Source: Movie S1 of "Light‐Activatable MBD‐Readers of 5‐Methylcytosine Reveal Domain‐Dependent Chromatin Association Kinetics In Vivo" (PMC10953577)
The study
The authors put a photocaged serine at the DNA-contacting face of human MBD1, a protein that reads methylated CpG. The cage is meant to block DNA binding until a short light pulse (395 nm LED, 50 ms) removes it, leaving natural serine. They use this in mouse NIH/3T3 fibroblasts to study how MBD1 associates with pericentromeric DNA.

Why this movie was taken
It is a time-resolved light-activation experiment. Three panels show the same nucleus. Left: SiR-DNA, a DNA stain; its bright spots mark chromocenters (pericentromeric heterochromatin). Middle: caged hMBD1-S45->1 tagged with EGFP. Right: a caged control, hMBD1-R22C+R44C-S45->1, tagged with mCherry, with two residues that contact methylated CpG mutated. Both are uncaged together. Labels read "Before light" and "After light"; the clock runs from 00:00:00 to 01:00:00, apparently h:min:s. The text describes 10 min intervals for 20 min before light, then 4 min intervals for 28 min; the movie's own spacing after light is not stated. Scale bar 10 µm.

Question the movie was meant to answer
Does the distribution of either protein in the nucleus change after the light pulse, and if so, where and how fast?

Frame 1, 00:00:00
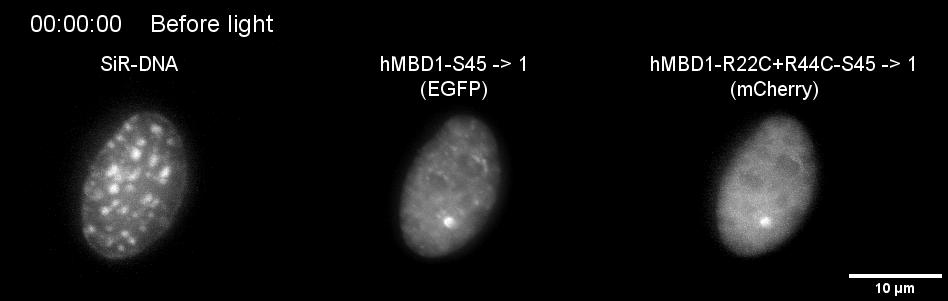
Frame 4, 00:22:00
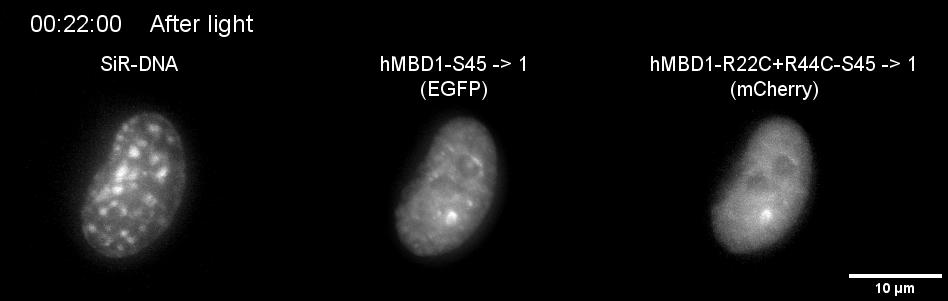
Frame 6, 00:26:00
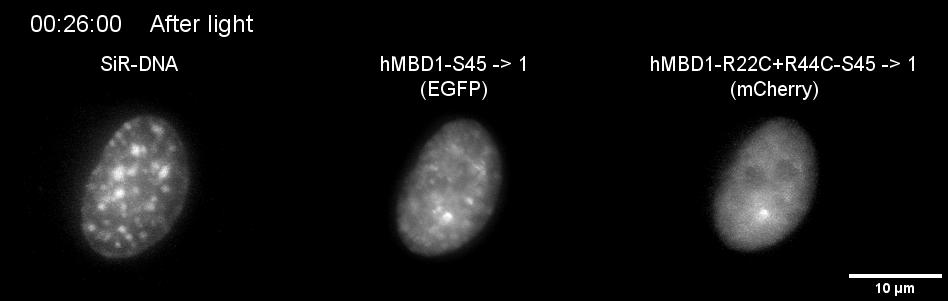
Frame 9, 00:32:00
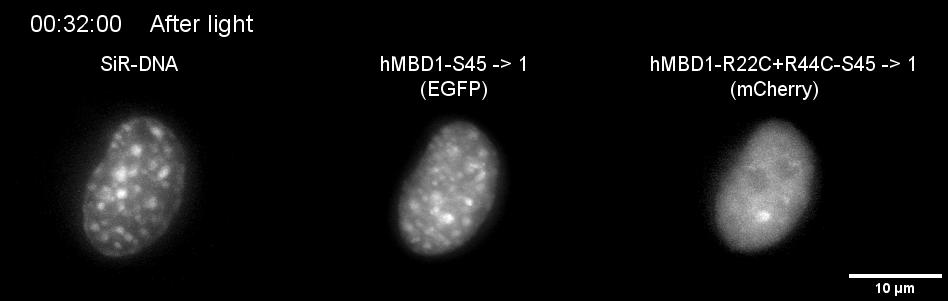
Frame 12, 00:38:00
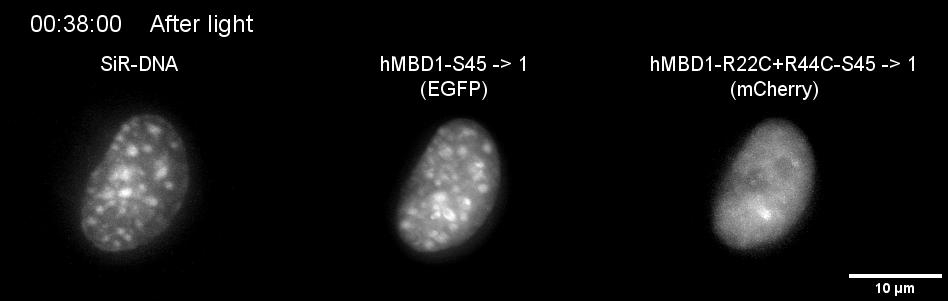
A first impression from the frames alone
Reader loading starts after a lag of minutes, although the pulse lasts 50 ms and diffusion takes seconds. Seen: EGFP over chromocenters is little changed at 22 and 24 min, grainier at 26-28 min and distinctly spotted by 32 min. Established: a soluble nuclear protein usually crosses a nucleus in seconds to tens of seconds, and nitrobenzyl-type cages on alcohols can pass through a slowly decaying intermediate. Inference: a first-order arrival would be steepest straight after light, so a real lag would imply a hidden step. That step could be release of serine from a photoproduct, eviction of endogenous methyl-CpG readers, or cooperative multi-domain capture. The lag may belong to the caging chemistry rather than to MBD1 biology.

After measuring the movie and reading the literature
Reader loading starts early; lag is visual
In this one nucleus the DNA-methylation reader is already gathering on chromocenters in the first image two minutes after the light pulse, and it probably only seems delayed because the early rise is fainter than the graininess of the nucleus.

What could not be tested comes first. There is one movie of one nucleus, sampled every two minutes, so a lag of a minute or less is invisible, and neither serine release nor MBD1 photobleaching recovery was measured.

The first reader saw the caged reader stay smooth for about four minutes after the pulse, turn grainy at six to eight and spotted by twelve, and inferred a hidden step. That sequence of appearances is real. A multi-minute lag is not supported.

Frames appear to be rescaled individually, so I used only gain-independent measures. Correlation of EGFP with the DNA stain goes from 0.07 at 20 min to 0.31 at 22 min, and slope from 0.05 to 0.16, while the binding-dead mCherry control and a displaced-mask null stay near zero. A spatial block bootstrap puts the 22 min rise above the pre-light mean in all 2,000 resamples. The best-fitting lag is zero in four of four measures. Upper bounds are 0.5 min for slope and correlation, 2.5 for the ratio, and 6 for per-spot contrast, which is too noisy to decide. Simulated lags of four and six minutes were recovered from slope. The early rise is uneven, and the first four minutes are not significantly the steepest, so I claim early onset, not a perfect exponential.

Why does it look late? Mean spot contrast is 1-5% in the first four minutes, against texture of about 7%; they cross at about 28-30 min, when the eye first reports spots. That this made the impression is inferred.

The paper agrees. Its text gives the same impression, a marked increase after 8 min, yet seven of seven plots of this construct are raised at the first two-minute point: Fig 3b, 4c, S8, S9b, S10b, S15c and S16. They share some cells, and S16 wavers at 24-26 min. Methods place the 20 min image just before the pulse.

What remains is slowness, not delay. Ten minutes is long beside MeCP2 residence times of seconds. Slow cage release would give a lag-free exponential and is not excluded. But cleavage of DMNB-serine is proposed in milliseconds, constructs with the same cage differ in half-time, and the CxxC3 mutant looks spotted by four minutes in example cells.

Verdict: the slow rise is published; the lag is probably a visibility threshold. Low interest.

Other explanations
(a) True multi-minute lag from a hidden step (photoproduct decay, eviction of endogenous readers, cooperative capture): against it are slope, correlation and ratio, and 7 of 7 plots; not excluded by the per-spot measure alone; about 4%.
(b) Lag of about 1 min or less: below resolution, untested.
(c) Focus, drift or scaling causing the 22 min rise: mCherry and the displaced-mask null stay flat, and the plots agree; about 3%.
(d) Uncaging by imaging light: pre-light frames are flat within noise; unlikely.
(e) A separate question is why the half-time is about 10 min. A slow first-order cage release would give a lag-free exponential, so this movie cannot exclude it. For: a review describes a dark hemiacetal step for nitrobenzyl-caged ATP, and a 2003 title cited there says it limits release for related ethers (not opened). Against it as the only cause: DMNB-serine cleavage is proposed to take milliseconds; constructs with the same cage differ, 6.3, 10.8 and 13.2 min singly and 7.4 against 10.5 min in the same cells; the CxxC3 mutant looks spotted by 4 min in example cells (S13a, S15b). Serine release was not timed, so the cage's share is untested.

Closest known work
Nearest: PMC10953577 (source, opened): same experiment, already fitted as lag-free pseudo-first-order kinetics. Left as new here: only an explicit lag fit and the visibility comparison, in one nucleus; no new biology.
PMC11284780 (opened by passages): transient absorption of DMNB-serine, the same caged amino acid, in DMSO; the aci-anion persists at 8 microseconds and cleavage is proposed in milliseconds; free amino acid, not protein in cells.
PMC10214457 (opened by passages): nitrobenzyl cage review with a dark hemiacetal step; no MBD.
PMC6957317 (opened by passages): MeCP2 residence about 2 s and 7 s; a related reader in neurons.
PMC8251764 (opened by passages): same laboratory, light-activated DNA methyltransferase with caged cysteine; methylation readout, not arrival.
PMC3546041 and PMC3068931 (opened by word search only): no MBD1 recovery half-time found.

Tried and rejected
Raw intensity over chromocenters: rejected, frames appear scaled to peak. Whole-nucleus cross-correlation for registration: unstable for mCherry in some frames; replaced by a fine-structure search with a median shift. A variable mask on the bright focus grew late in the movie; replaced by a fixed radius. Lagged and two-step models: both worse by AIC. Per-chromocenter contrast: same trend, too noisy to date onset. Test that 20-24 min is the steepest interval: not significant, so that claim is dropped. Searches for MBD1 FRAP and for timed serine release in a protein found no direct number. Not possible here: 5-10 s sampling, other nuclei, mass spectrometry of release.

